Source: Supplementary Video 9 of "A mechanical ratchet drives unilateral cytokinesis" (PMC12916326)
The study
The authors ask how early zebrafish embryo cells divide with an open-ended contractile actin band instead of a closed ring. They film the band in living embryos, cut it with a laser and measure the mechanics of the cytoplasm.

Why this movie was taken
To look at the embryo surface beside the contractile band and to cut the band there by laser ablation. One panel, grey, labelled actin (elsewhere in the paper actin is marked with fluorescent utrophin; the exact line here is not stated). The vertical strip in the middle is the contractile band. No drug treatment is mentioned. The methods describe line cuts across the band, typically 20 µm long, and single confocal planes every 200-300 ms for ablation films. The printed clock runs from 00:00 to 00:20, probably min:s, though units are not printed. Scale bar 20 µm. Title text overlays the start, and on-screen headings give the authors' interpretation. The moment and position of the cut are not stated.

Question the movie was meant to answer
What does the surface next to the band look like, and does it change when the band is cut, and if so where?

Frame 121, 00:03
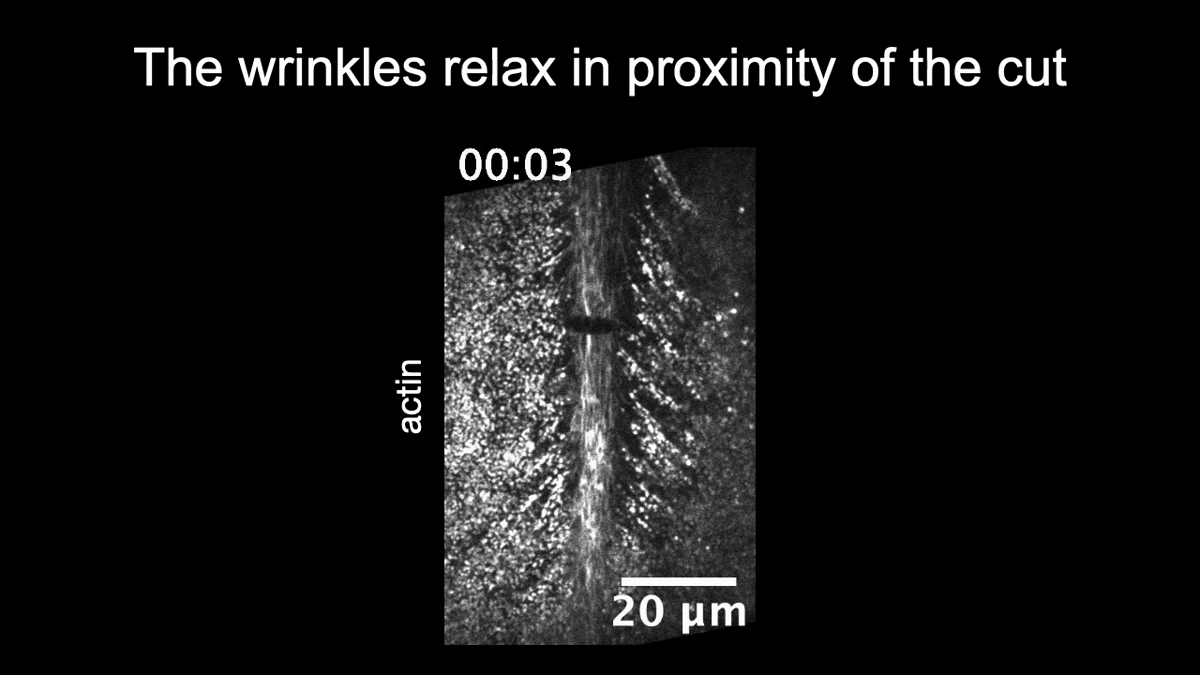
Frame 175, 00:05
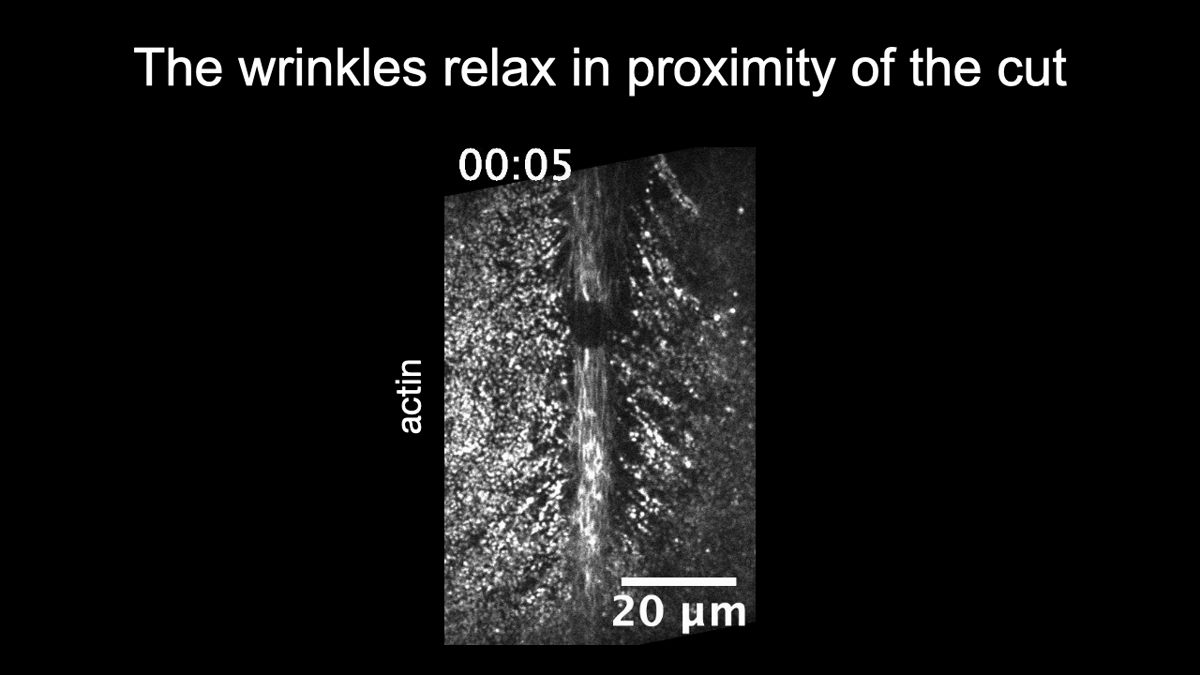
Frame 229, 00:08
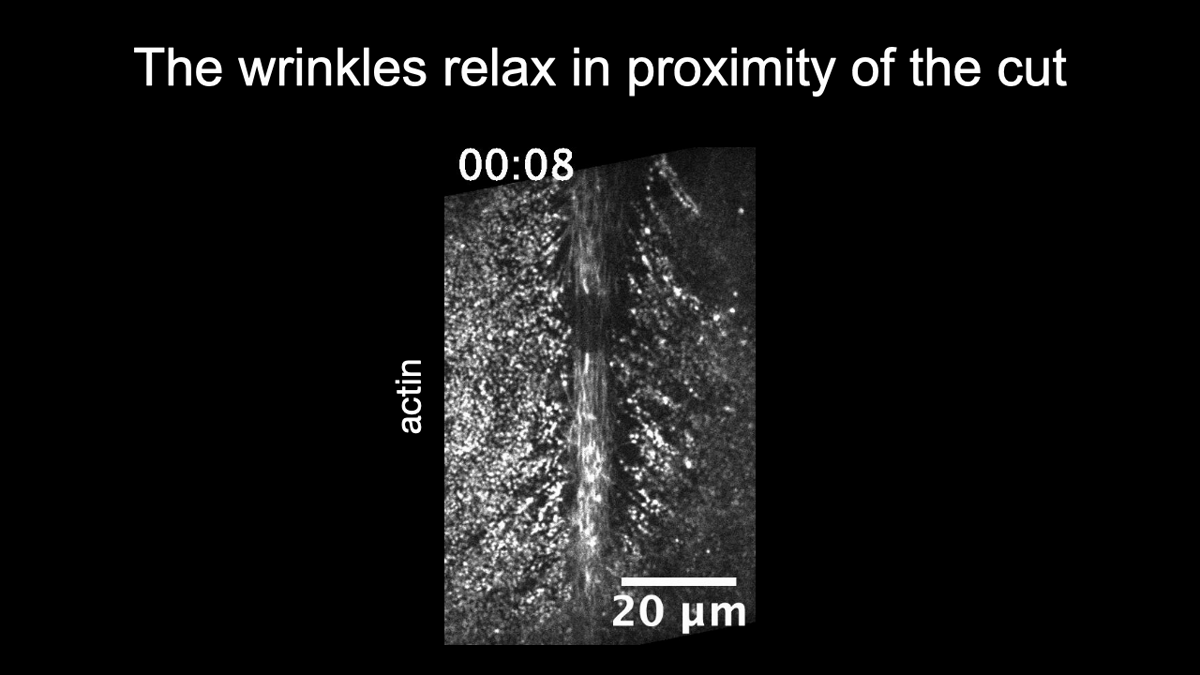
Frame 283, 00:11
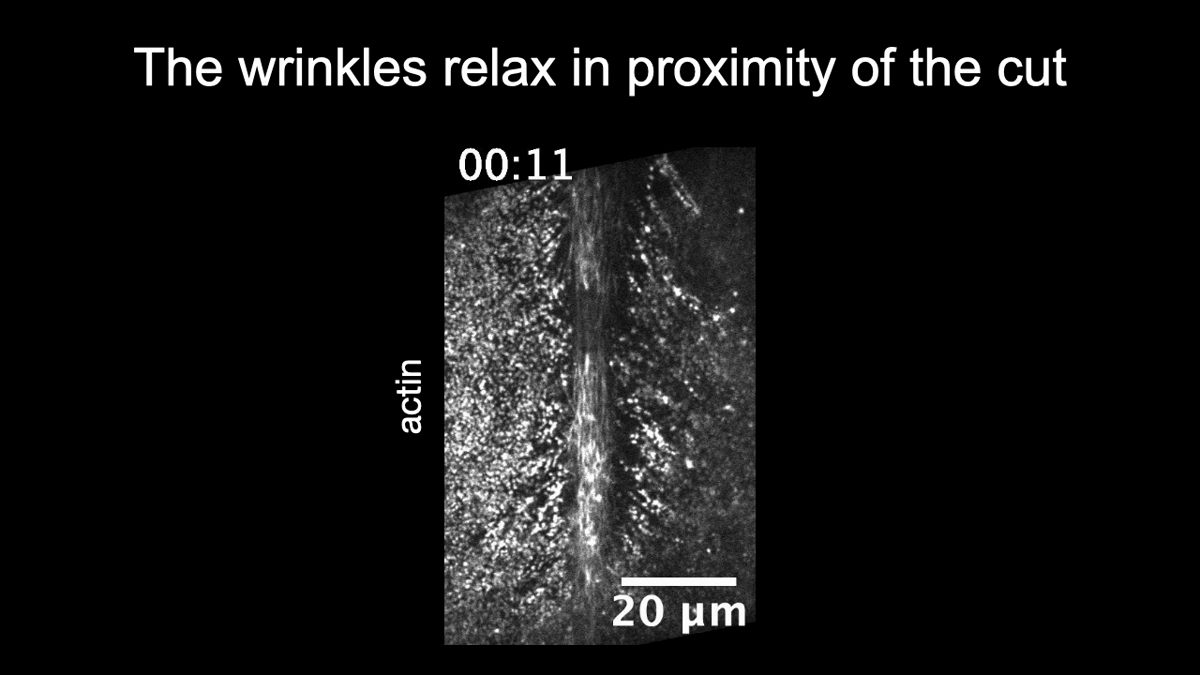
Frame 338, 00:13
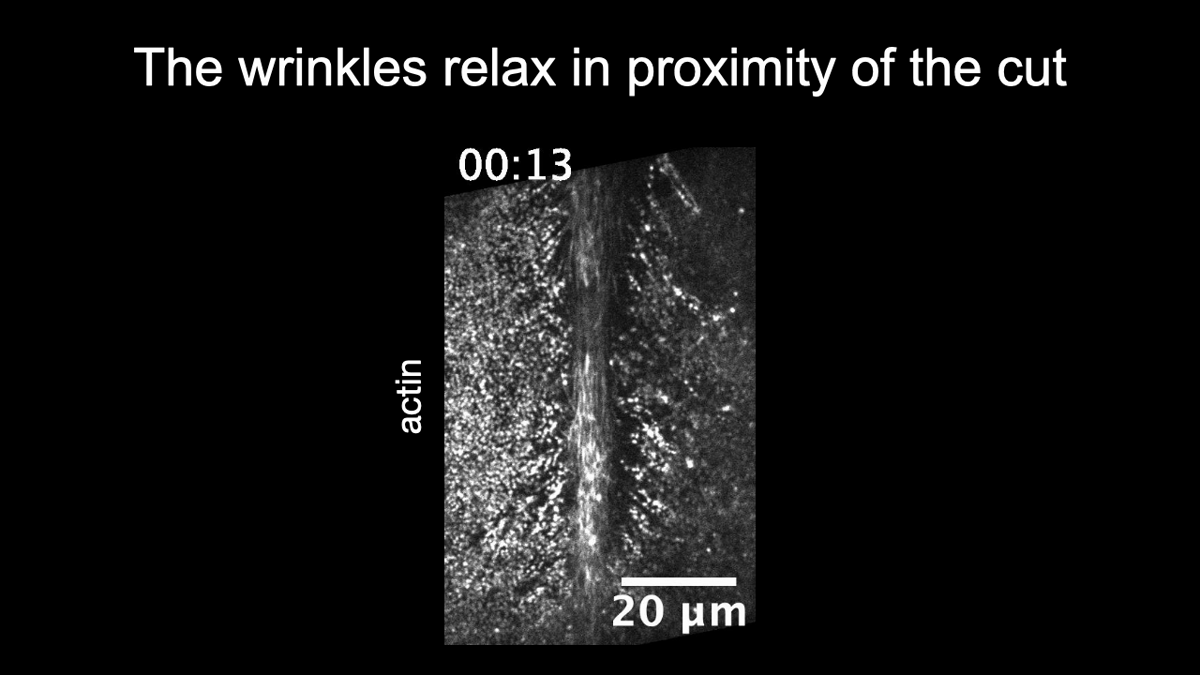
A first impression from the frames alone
Oblique rows of actin puncta are lost near the cut within seconds but survive farther along the band. Frames: rows near the gap are still partly visible at 00:03, loosen at 00:04, and are scattered by about 00:05 on the narrower flank. Rows beside the dense patch remain on both flanks to 00:20. The loss occurs during the fast recoil, with no obvious delay. Inference: the folds are probably held elastically by the loaded band and are not fixed structures, and the unloaded zone is short. The laser slit also passed beyond the band, so direct damage or a height change is not excluded.

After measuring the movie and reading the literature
Surface wrinkles fade near a cut contractile band
In one zebrafish embryo, bright actin rows on one of the two sides of a cut contractile band faded over several seconds within about 9 µm of the cut and were dimmed less farther along, which the authors already report as local wrinkle relaxation.

The tests that would settle the cause cannot be run here: there is no z-stack, no cut confined to folded cortex and no uncut wrinkled embryo. Everything below rests on one cut in one embryo.

Beside the contractile band, the actin cortex carries oblique rows of bright dots, which the authors call wrinkles. The first reader noted that rows near a laser cut are lost within seconds on both flanks, while rows farther along survive.

This is real on one of two flanks. After correcting a 40-pixel shift of the view and following the cortex as it moved, dot contrast on the right flank fell to about 0.4 of its starting value from 3 µm above to 9 µm below the cut, was 0.79 at 9-15 µm and 0.88-1.27 beyond. Far-left cortex kept 0.86-1.06, so bleaching or global defocus does not explain it. Above the cut the profile is uneven (0.80, 0.68, 0.96). On the left flank, cortex nearest the cut had little row order to lose; contrast there stayed at 0.82-0.90, with 0.66 at 9-15 µm. Row order itself is noisy, and fell in some distant bins on both flanks.

The rows are not gone by 00:05. Contrast decays with a time constant of about 4.5 s, slower than the lower band piece (1.1-1.5 s) and similar to or slightly slower than the upper (3.1-4.0 s). Mean and peak intensity fall as well, so the dots dim rather than only rearrange. Moving the early image by the measured flow keeps the rows, but that test also fails in distant bins, so it is weak.

The best account is that the pull of the band holds the surface in folds, and that cutting it unloads a short stretch. Flattening is inferred; local sinking out of the focal plane would look the same. The laser-damage control is split: a longer cut across unfolded cortex in Video 2 left the right flank at 0.88 or more away from the line, but a left-flank stretch fell to 0.65. It also counts against the account that the left flank moved at least as far as the right without a comparable fade. 'Elastic' is not shown.

The finding is in the source paper: the text states that wrinkles locally relax on cutting and reads this as anchoring to a stiff substrate, and Supplementary Fig. 5c shows stills of this movie, with at least n = 1. What is left is a rough length, a rate and a left/right difference. None of 4 other movies opened can repeat it. Value is low.

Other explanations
1. Local tilt or sinking of the surface out of the plane, without unfolding (about 20%). For: mean intensity and contrast drop together in a single plane. Against: distant regions keep contrast, so it is not global defocus. Not separable here from flattening.
2. Laser damage or actin disassembly beside the slit (about 15%). For: faint dark extension past the band on the right (0.43-0.5 of neighbours at x 198-209); in the Video 2 control, contrast on the left flank fell to 0.65 at -12..-3 µm and 0.72 on the line, with no obvious folds. Against: main-movie loss reaches about 9 µm and grows over seconds; in Video 2 the right flank was 0.88-1.03 away from the line and 0.76 on it, left 3..9 µm was 1.12. So the control is clean on 1 of 2 flanks only.
3. In-plane scattering. Warping frame 121 by the measured flow keeps rows at -3..9 µm (0.34->0.35, 0.35->0.36) while the actual late image has 0.20 and 0.16. This disfavours bulk flow, but the same gap appears at 9..15 (0.25 vs 0.06) and 21..27 µm (0.34 vs 0.14), so it is not specific to the cut, and motion finer than the smoothed flow field is not excluded.
4. Bleaching: not the main cause; far-left contrast ends at 0.86-1.06 of pre.
5. Turnover or drift of the pattern with time: not excluded for the milder changes; the pre-cut stretch lasts under 2 s.

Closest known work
PMC12916326 (opened, source paper): same observation in the same movie and same reading (wrinkles caused by the band relax locally on cutting); left over are only the numbers and the left/right difference. PMC6018151 (opened by passages): reconstituted contracting actomyosin sheets buckle spontaneously; shares contraction-driven buckling, differs in being in vitro, unattached to a substrate and uncut. PMC13640693 (not opened, abstract opening only): local fluidization of cytoplasm in large cells; no wrinkles mentioned in what was shown. Eight searches showed no other report of wrinkles beside a cut cleavage band; folds beside furrows in other eggs are a recalled lead that was not tested.

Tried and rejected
Row order as the measure: too noisy (far cortex reaches 0.34). First maps with wrong cut position and scale, replaced. Automatic gap-width fit: edge finder jumped at about 10 s as the gap refilled, so its 0.7 s constant is not used. Exponential fits with absurd constants in regions of little change are ignored. Warp test kept only as weak evidence, since it also fails in distant bins. Videos 1, 3, 11 as replicates: Video 3 has patchy cortex without folds, Video 11 small cuts within the band, Video 1 no cut. Could not be run: z-stack, flank-only cut, uncut wrinkled control.

